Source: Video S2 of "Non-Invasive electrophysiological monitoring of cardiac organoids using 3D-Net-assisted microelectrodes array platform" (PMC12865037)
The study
The authors grow cardiac organoids from human induced pluripotent stem cells (reprogrammed BJ fibroblasts), collected at day 20 and about 2.5-3.0 mm wide. They place them on a flat microelectrode array chip under a silicone mesh (3D-Net) meant to hold them on the electrodes in about 1 ml of medium, and test drug responses.

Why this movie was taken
It accompanies the test of isoproterenol, a β-adrenergic receptor agonist. Left panel: "Baseline", before drug. Right panel: "0.3 µM ISO", after drug. The view appears to be plain transmitted light with no fluorescent marker. The chip type is named for 16 electrodes; the 4 × 4 dark dots are presumably these. Electrical recordings were made after 17 min in drug, but the timing of this movie, its frame interval and its scale are not stated. The panels look like the same organoid, but this is not stated.

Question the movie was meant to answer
Does the organoid's spontaneous beating differ between baseline and isoproterenol, and if so, how?

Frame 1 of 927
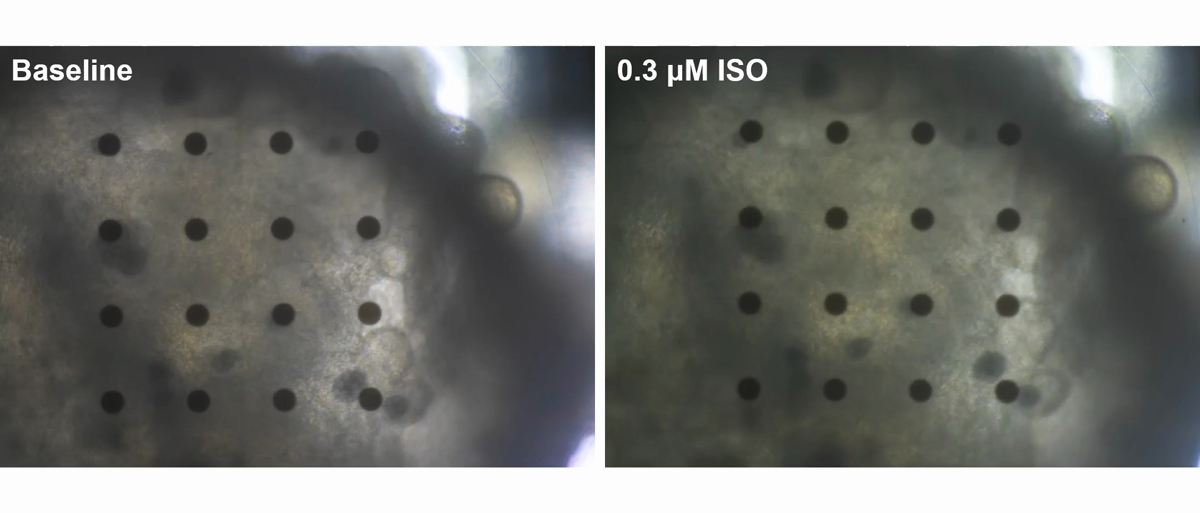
This cardiac organoid is a millimetre-scale tissue grown from human iPSCs, in which cardiomyocytes are coupled into a beating mass. In such tissue, pacemaker-like cells depolarise spontaneously, gap junctions spread the action potential, and calcium entering through L-type channels triggers further release from the sarcoplasmic reticulum, so sarcomeres shorten. Isoproterenol probes how this cycle is tuned: β-adrenergic receptors raise cAMP, which promotes pacemaker HCN current directly and, through PKA, calcium entry and reuptake. In responsive cardiomyocytes this usually speeds beating and relaxation and often strengthens contraction, but immature tissue can respond weakly.

Here the organoid covers all sixteen presumed electrodes, with a dark margin where thick or curved tissue probably blocks more light, and rounded translucent buds that may be fluid-filled cysts. The same edge bud and dark inclusions recur in both panels, supporting a single organoid filmed twice. Those inclusions sit slightly differently against the fixed electrodes after drug, which could reflect another contraction phase or a small resettling of the tissue. The tissue looks intact in both conditions, but one still frame cannot show whether it is contracting or resting, so rate, rhythm and strength remain open. Tissue displacement against the electrodes will report mechanical beating, not voltage.

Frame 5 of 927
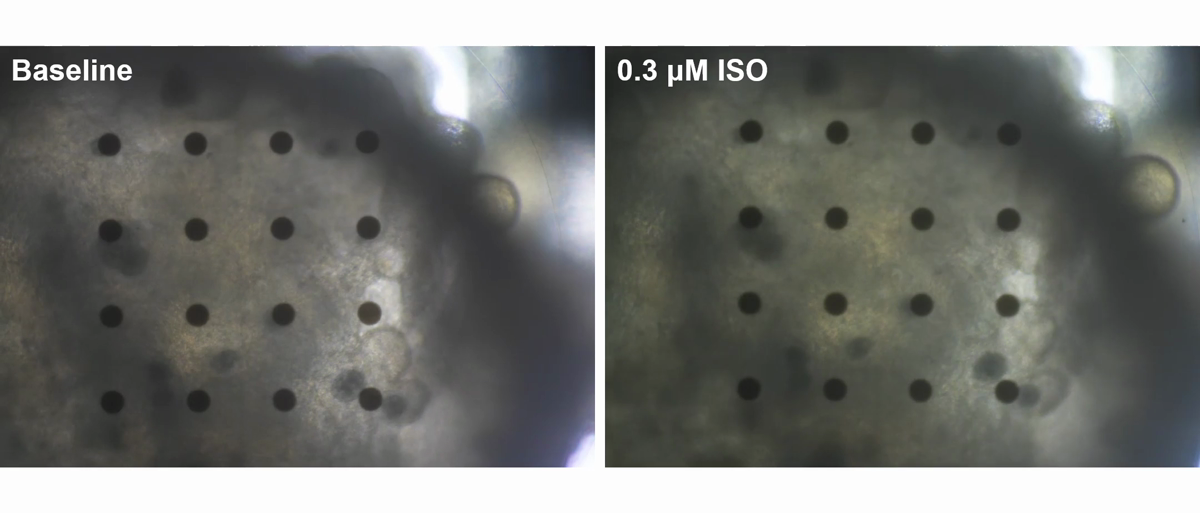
The organoid is moving in both conditions, but a new contraction is a secure reading in neither. At baseline, the edge bud, the corner cyst and a dark inclusion near the upper margin all begin to slide inward, and the pale tissue beside the outer electrodes dims very slightly. Shortening muscle could be pulling the rim toward the centre, or the tissue could be recoiling from a contraction that began before the recording; part of one movement cannot separate these.

With isoproterenol, the parts move in different directions. The edge bud and upper inclusion shift sideways toward the outer side of the tissue, the bud by about a twentieth of its own width, while the corner cyst dips slightly inward. Uneven motion of this kind is what a coupled tissue would show when one region begins to shorten and drags on neighbours that are still at rest, so this is probably the very start of a beat.

The electrodes stay still, which argues against stage or camera drift. The action potential and calcium release that probably drive the motion are not visible. The cycle phase in each panel says nothing about the drug, because the recordings may have been aligned arbitrarily, and rate and strength cannot yet be compared.

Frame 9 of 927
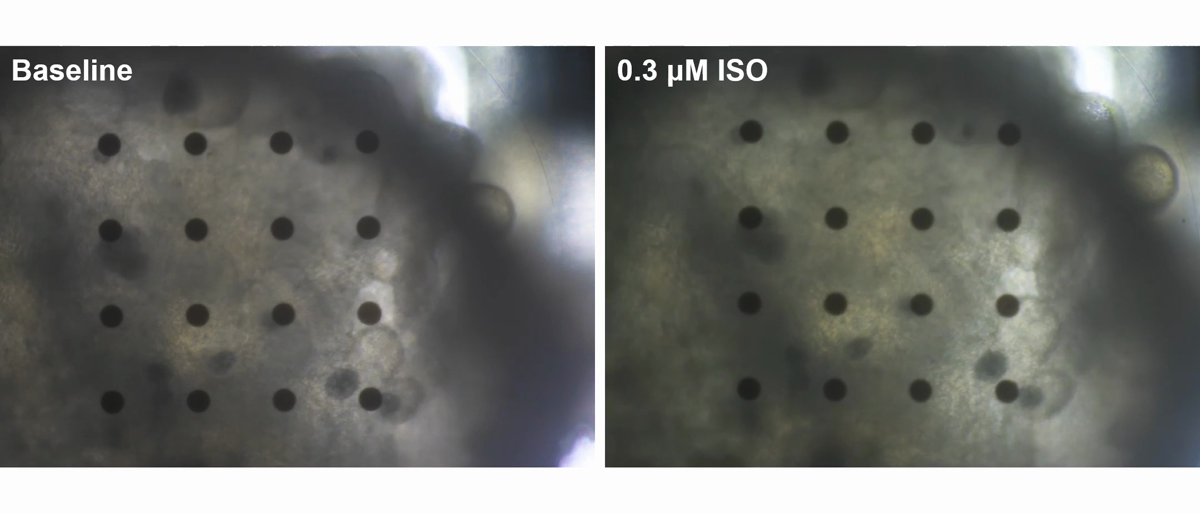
Under isoproterenol the organoid now makes its fast contraction stroke, while the baseline tissue finishes swinging inward and starts to come back. In the drug-treated tissue the edge bud is carried outward by about a fifth of its own width, the corner cyst moves outward with it, and the pale tissue beside the outer electrodes brightens by about a tenth. Most of this happens in the first half of the interval and is then held. The thick dark margin narrows while the paler tissue next to it spreads, so cardiomyocytes in the margin are probably shortening and stretching a thinner, more compliant strip. Abrupt onset followed by a hold fits a sudden, coordinated calcium release that is not yet cleared, although calcium is not visible.

At baseline, the bud, the corner cyst and the upper inclusion move quickly inward as the pale tissue dims, and then partly reverse before the interval ends. That is probably elastic recoil carrying the tissue past its resting position, though a later contraction of muscle lying over the electrodes could give the same inward swing.

The opposite phases may only reflect how the two recordings were aligned, so neither rate nor relaxation speed can be compared yet.

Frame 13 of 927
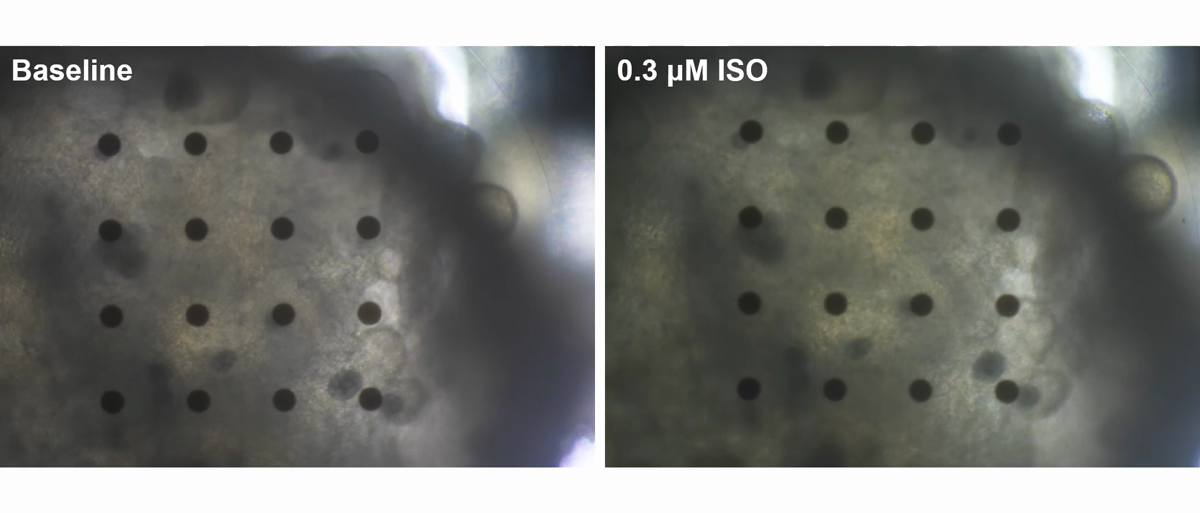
The organoid relaxes in both conditions. Under isoproterenol the edge bud drops back through most of its outward excursion, the corner cyst and its neighbouring inclusion return inward, and the pale tissue beside the outer electrodes loses nearly all the brightness it gained. Cytosolic calcium is probably falling as SERCA and sodium-calcium exchange remove it, letting cross-bridges detach so that the stretched strip recoils and the margin widens again. PKA phosphorylation of phospholamban would speed that reuptake, but nothing here reports it. The whole outward-and-back swing has taken only about seven or eight frames.

At baseline, the tissue first holds and then eases back outward from its inward extreme: the bud, corner cyst and upper inclusion all move a few pixels toward the rim and slow down, and more of the inclusion beside the corner electrode is uncovered. The pale tissue does not brighten with this outward motion, unlike during the drug-treated stroke, so this looks like settling after an inward overshoot and not a new contraction.

One swing under drug and one partial cycle at baseline cannot give a rate; successive contractions in both conditions are needed.

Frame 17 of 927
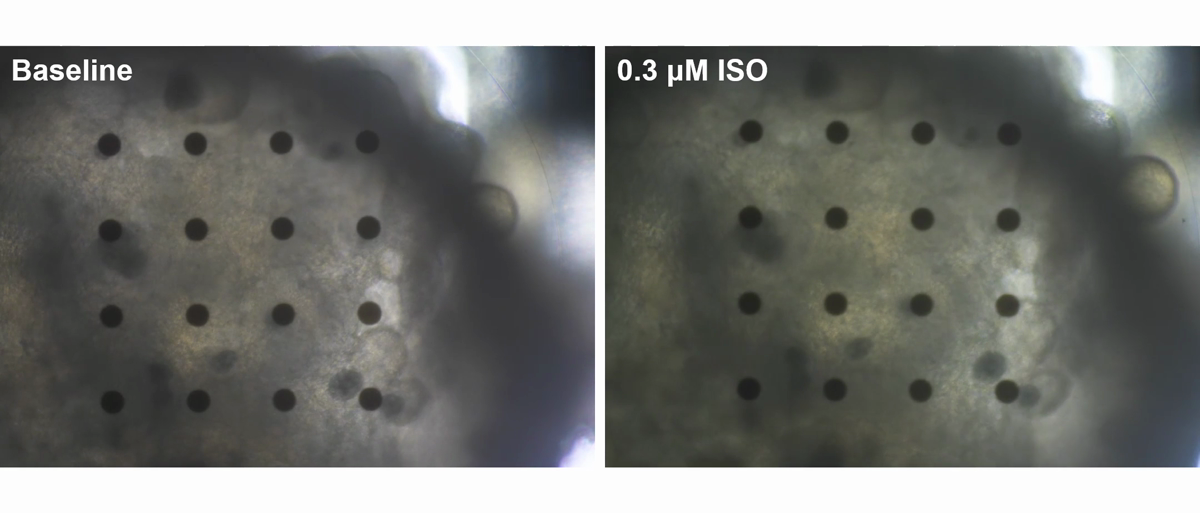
The baseline organoid has finished its beat and now rests: its edge bud, corner cyst and upper inclusion settle by less than a pixel and then stay fixed against the electrodes. With no net shortening, calcium is probably low and most cross-bridges detached, while pacemaker-like cells drift silently toward threshold, an electrical phase that tissue motion cannot report.

Under isoproterenol the contraction is over too, but the tissue does not come fully to rest. The edge bud and the upper inclusion keep creeping toward the outer side by about two pixels while the corner cyst creeps slightly inward, and the pale tissue beside the outer electrodes stays near its dim level. Late viscoelastic recoil of the thick margin would give this kind of slow readjustment; residual tension or a small early activation somewhere else in the tissue could look similar.

The difference is suggestive, because a tissue that is still readjusting has had less time at rest. It does not yet show a faster rhythm, since only one full contraction under drug and the end of one at baseline have been seen.

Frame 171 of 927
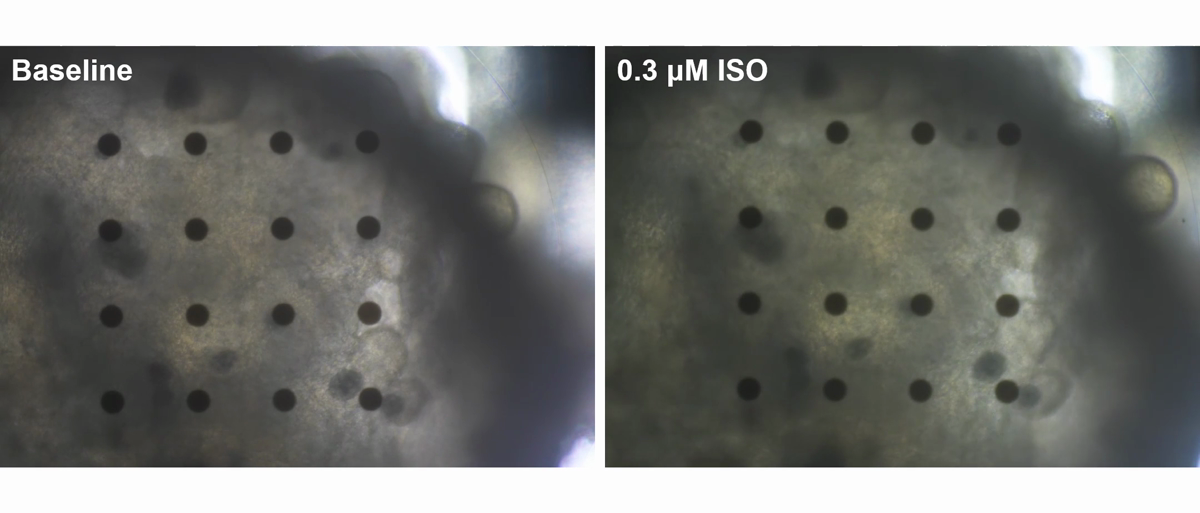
The organoid beats much more often under isoproterenol. In this stretch the baseline tissue contracts 4 times, about once every 37 frames, while the drug-treated tissue contracts 10 times, about once every 15 to 16. If the two panels play at the same speed, that is more than a doubling of rate. This is the expected direction: isoproterenol accelerates iPSC-derived pacemaker cells and shifts their HCN current positively, with half-maximal effect near 73 nM [PMC8245366], and 0.3 µM markedly raised spontaneous frequency in iPSC-cardiomyocyte layers [PMC9299844]. Which current acts here is not shown.

In both conditions each beat carries the edge bud and corner cyst outward as the pale tissue beside the outer electrodes brightens. The thick margin narrows while that strip spreads, so muscle in the margin probably shortens and stretches it. At baseline the tissue then swings inward past rest, and the tissue over the electrodes converges slightly, before about 20 still frames follow. That second swing may be recoil or later shortening elsewhere; multiphasic motion is known in iPSC-cardiomyocyte layers fixed to rigid surfaces [PMC9299844].

Under drug the still period nearly disappears. The tissue nevertheless returns to the same shape after each beat, so relaxation still keeps up.

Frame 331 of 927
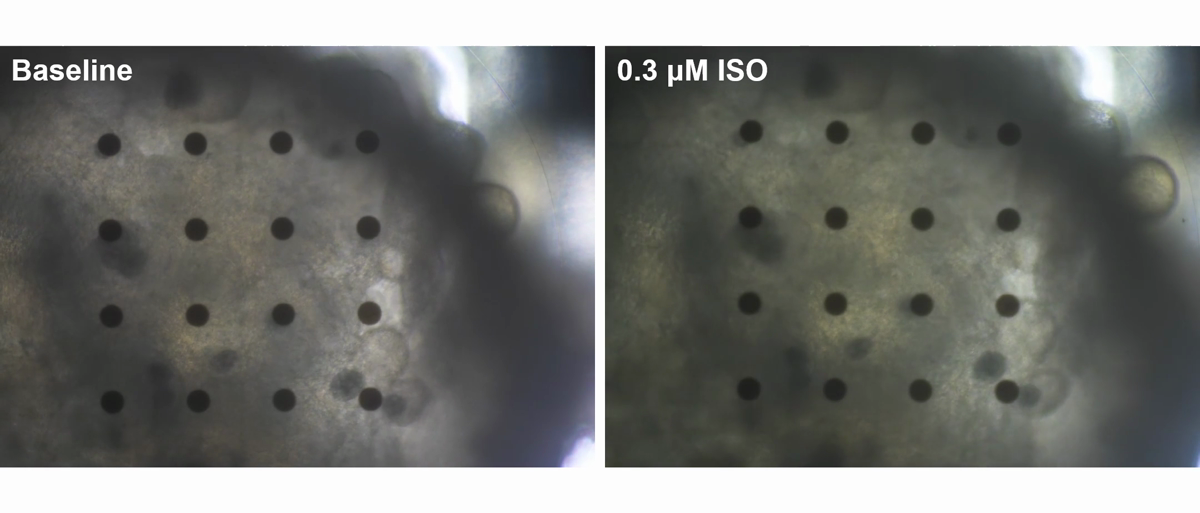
The organoid keeps its two different rhythms: 4 contractions at baseline in this stretch against 10 under isoproterenol, the same contrast as before. A steady faster rhythm over many beats argues for a maintained change in pacemaking, as sustained cAMP signalling would give, and not for a short burst or an irregular run.

Most of the shortening of the cycle comes out of rest. The baseline edge bud stands still for about half the time, whereas the drug-treated bud is almost never still: it swings outward, returns, and creeps until the next beat. Faster diastolic depolarisation would shorten the gap between contractions in this way, though voltage is not visible.

Under isoproterenol the bud, the corner cyst and its neighbouring inclusion still go outward together in each beat and come back to the same places, so the beats have not fused and there is no progressive contracture. Their shared timing suggests coupled muscle moving them, with the translucent cyst probably carried passively. Baseline tissue ends the stretch just leaving rest, with the bud and cyst starting outward. Displacement reports neither force nor calcium, since thickness and tethering also shape it.

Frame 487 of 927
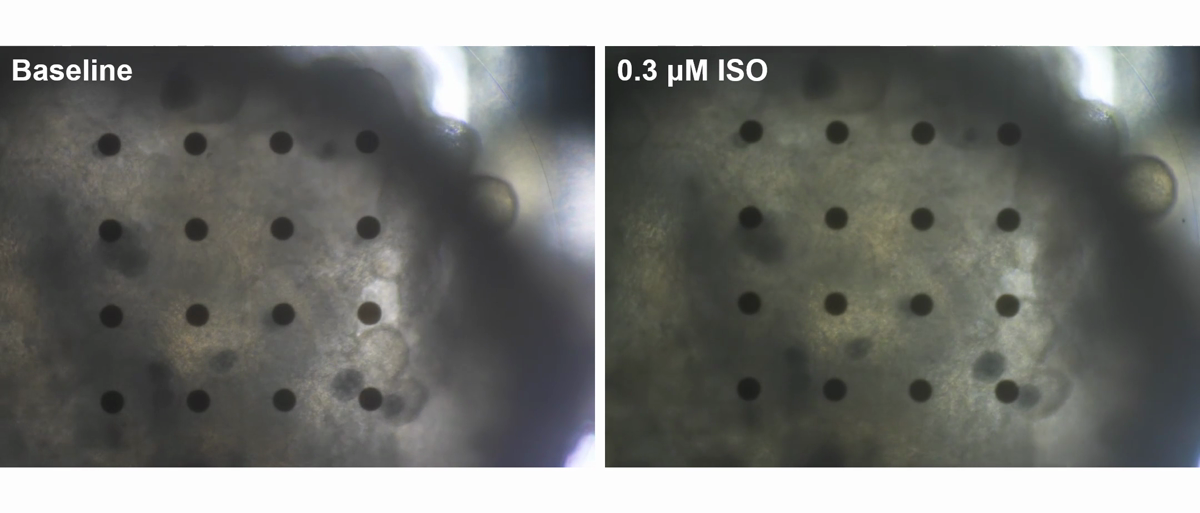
The organoid contracts 5 times at baseline and 10 times under isoproterenol in this stretch, so the faster rhythm persists; the extra baseline beat only reflects where the stretch starts and ends. In the latest drug beat the edge bud and corner cyst move outward within a few frames, the pale tissue beside the outer electrodes brightens by about a tenth, and both are back near rest within about ten frames, with little time before the next beat is due. Brightening together with spreading of this strip fits a compliant load stretched and thinned by muscle shortening in the thicker margin, although focus could add to it.

At baseline, the stretch ends with the organoid just past the peak of a contraction. The edge bud is still displaced outward and the pale tissue still bright, while the inclusion near the upper margin has already swung inward. The parts of the tissue therefore do not move in step. A propagation delay, or one region relaxing and being pulled while another still holds tension, could produce this; motion alone cannot tell them apart.

Neither condition shows contracture or lasting displacement over the electrodes, so calcium is probably still cleared sufficiently between beats even at the higher rate.

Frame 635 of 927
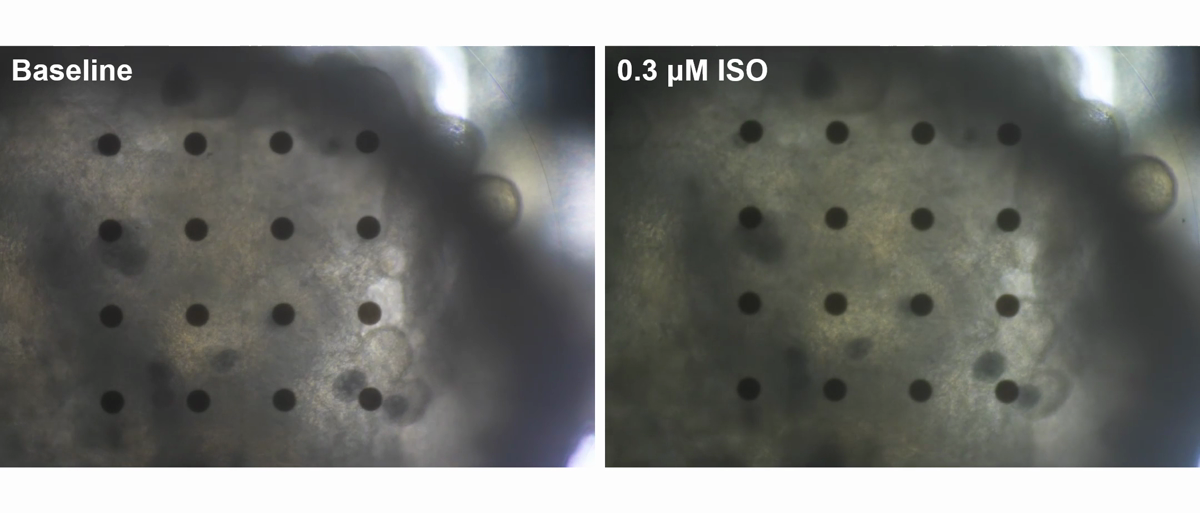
The organoid produces 4 beats at baseline and 9 under isoproterenol in this stretch, and both rhythms stay regular. At baseline, the edge bud and corner inclusions rest inward for most of each interval, then swing outward together; the stretch ends at the height of one such contraction, with the pale tissue beside the outer electrodes bright. Under isoproterenol, the same region makes its outward excursion with similar brightening, returns, and is late in relaxation at the end, shortly before another beat is due.

The long inward dwell and brief outward swing have the same order in both conditions, so the drug has not reversed the direction of contraction. Coupled muscle in the margin probably pulls and thins this compliant strip in both, although focus could add to the brightening.

The effect on movement size depends on the place. The bud travels at least as far under drug as at baseline, but the corner cyst and the upper inclusion travel only about half as far or slightly more. A stronger twitch is therefore not evident, which could reflect less time for refilling of calcium stores and for recoil at the higher rate, or different tethering after the tissue resettled. Displacement cannot decide between these or report force.

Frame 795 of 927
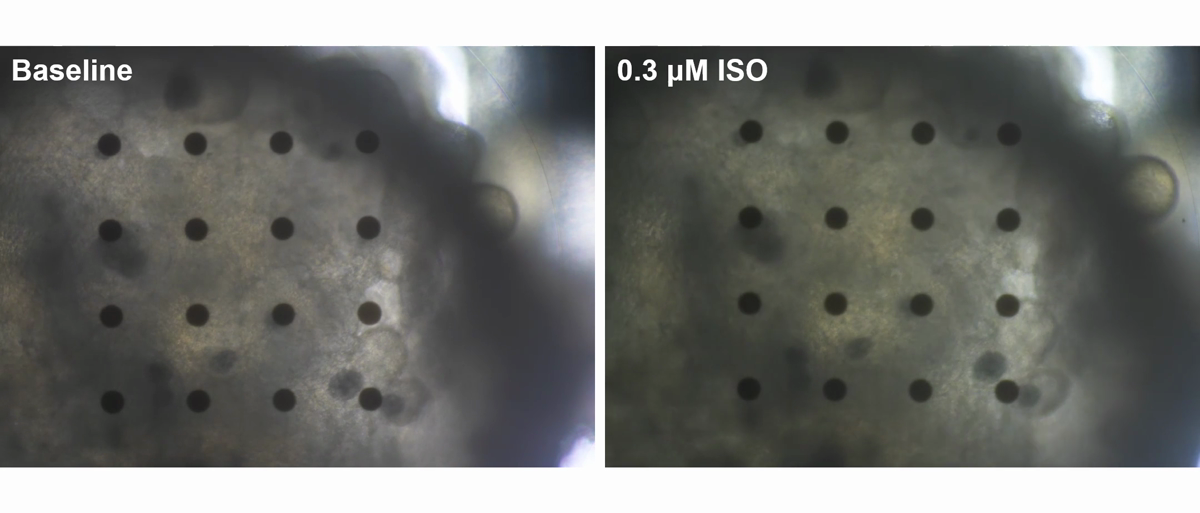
The organoid is still beating and recovering near the end of the recording, with 10 contractions under isoproterenol against 4 at baseline in this stretch. The higher rate has therefore lasted through most of the movie with no sign of contracture, dropped rhythm or creep over the electrodes. Acceleration of this size means that the receptors, cAMP signalling and pacemaking machinery are probably already coupled in this young tissue, although the movie tests none of these steps directly.

Under isoproterenol, the corner cyst moves outward quickly as the adjacent pale tissue brightens, comes back more slowly, and creeps a little further inward just before the next beat. Baseline tissue ends inward, dim and still, in the state it holds through much of each cycle. Both patterns support reading inward as rest and outward as contraction. Muscle conserves volume as it shortens, so shortening in the margin could bulge this compliant rim outward as an alternative to simple pulling and thinning.

Faster relaxation is not evident from the bud: the excursion is briefer under drug, but its return takes about as many frames as at baseline. The drug effect seen here is mainly on rate, and displacement cannot settle force.

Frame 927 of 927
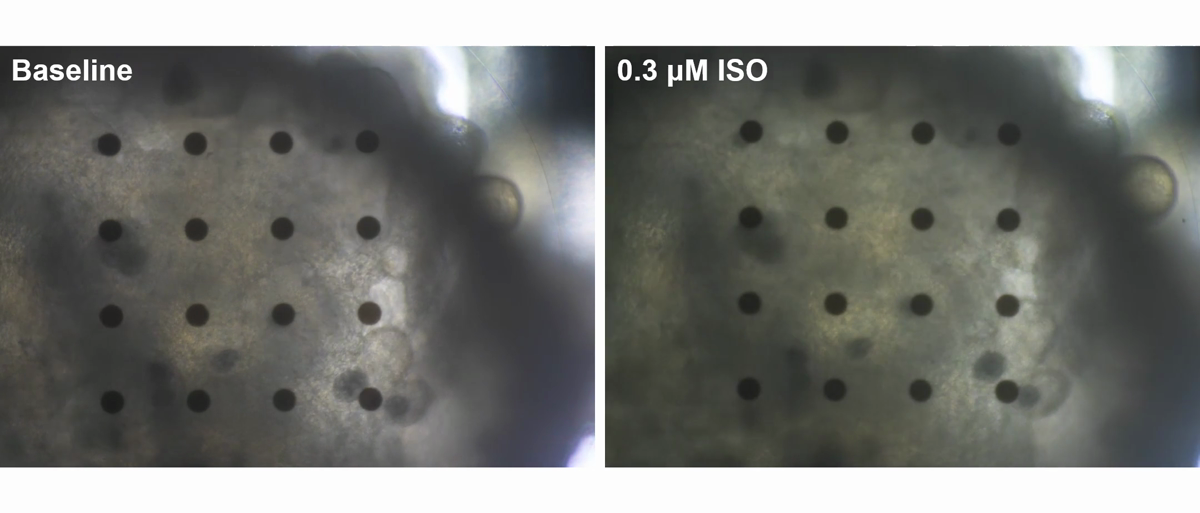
The organoid ends the movie excitable in both conditions and still at two different rates: 8 contractions under isoproterenol in this last stretch, against 3 complete baseline beats and a fourth that reaches its outward position in the final frames. At baseline, the tissue stays inward and dim for most of each interval; then the edge bud and corner inclusions swing outward together and the adjoining pale tissue brightens, probably as muscle in the margin contracts. Under isoproterenol, the corner cyst moves outward abruptly, returns more gradually, and is at rest at the end. Rapid shortening followed by slower relaxation fits fast calcium release, then slower reuptake and cross-bridge detachment.

The drug-treated rhythm has slowed slightly, to about 16.5 frames per beat from about 15.5 early on, while the baseline interval is unchanged at about 37. Mild receptor desensitisation, cooling of the medium or drifting pacemaker activity could each do this; the change is small beside the difference between conditions.

The opposite phases at the end reflect two separate recordings and carry no drug effect; the difference in rate does not depend on phase. The tissue still recovers its shape after every beat, and no gain in contraction strength is apparent, though displacement is not force.

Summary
This iPSC-derived cardiac organoid works as coupled muscle: pacemaker-like cells presumably trigger action potentials, calcium release shortens sarcomeres, and reuptake lets the tissue recoil. The movie shows only tissue movement.

Both conditions beat regularly from frame 1 to 927. In each beat the edge bud and corner cyst swing outward, the thick dark margin narrows, and the pale strip beside the outer electrodes spreads and brightens by about a tenth. Outward motion is therefore probably contraction, with margin muscle stretching a compliant strip. At baseline the tissue then swings inward past rest, settles, and stands still for about half the cycle. Under isoproterenol the cycle fills with motion: the bud is almost never still. The tissue recovers its shape after every beat in both, with no contracture or lost excitability.

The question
Yes, beating differs, mainly in rate. Baseline tissue starts 25 beats, one every 37.1 frames; drug-treated tissue starts 58, one every 15.9 frames. That is about 2.3 times faster, provided both panels play at the same speed. The file does not state this, but the rise and return of the bud take similar numbers of frames in both, which would not be expected if the drug panel were simply sped up. In the companion vehicle movie the interval barely changes with 0.1% DMSO (about 31.5 to 30.7 frames), so handling alone need not do this, though that appears to be another organoid. The direction fits other work: 0.3 µM isoprenaline markedly raised spontaneous frequency in iPSC-cardiomyocyte layers [PMC9299844].

Most of the saving comes from rest. The bud's outward excursion shortens from about 8 to 6 frames, while the gap between excursions falls from about 29 to 10. Its return is not faster, so a lusitropic effect is not evident. Stronger contraction is not evident either: the bud travels about as far, but inclusions over the electrodes travel less, some by half or more. Displacement is not force. Frame intervals in real time, more organoids and washout are needed.

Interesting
The shortening of rest is what faster pacemaker depolarisation would give. Isoproterenol shifts HCN current positively and accelerates iPSC-derived pacemaker cells [PMC8245366], so that is a plausible cause, not one seen here. An HCN blocker added with the drug, under voltage mapping, would test it.

Baseline beats have two phases, outward then inward past rest, and the upper inclusion can be moving inward while the bud is still out. The inward phase could be elastic rebound or later shortening of tissue over the electrodes, which converges slightly then. Multiphasic motion occurs in iPSC-cardiomyocyte layers held on rigid surfaces and vanishes on detachment [PMC9299844], so the stiff chip may contribute. The inward swing is much smaller under drug. Comparing free-floating with chip-held organoids, paced at one rate, would separate rate from tethering.

The drug-treated rhythm slows by about 6% through the movie while baseline does not. Desensitisation, cooling or drift are all possible; a longer recording with temperature control would tell.

The translucent bud and cysts probably act as passive loads; their identity as fluid-filled structures is a guess. Troponin and epithelial staining with motion tracking would test it.

The tissue sits differently on the electrodes between conditions: under drug the bud lies farther outward and the corner inclusions are offset, while a more central inclusion differs less. Local resettling, resting tone or handling could explain this. Continuous imaging through vehicle, drug and washout would separate them.

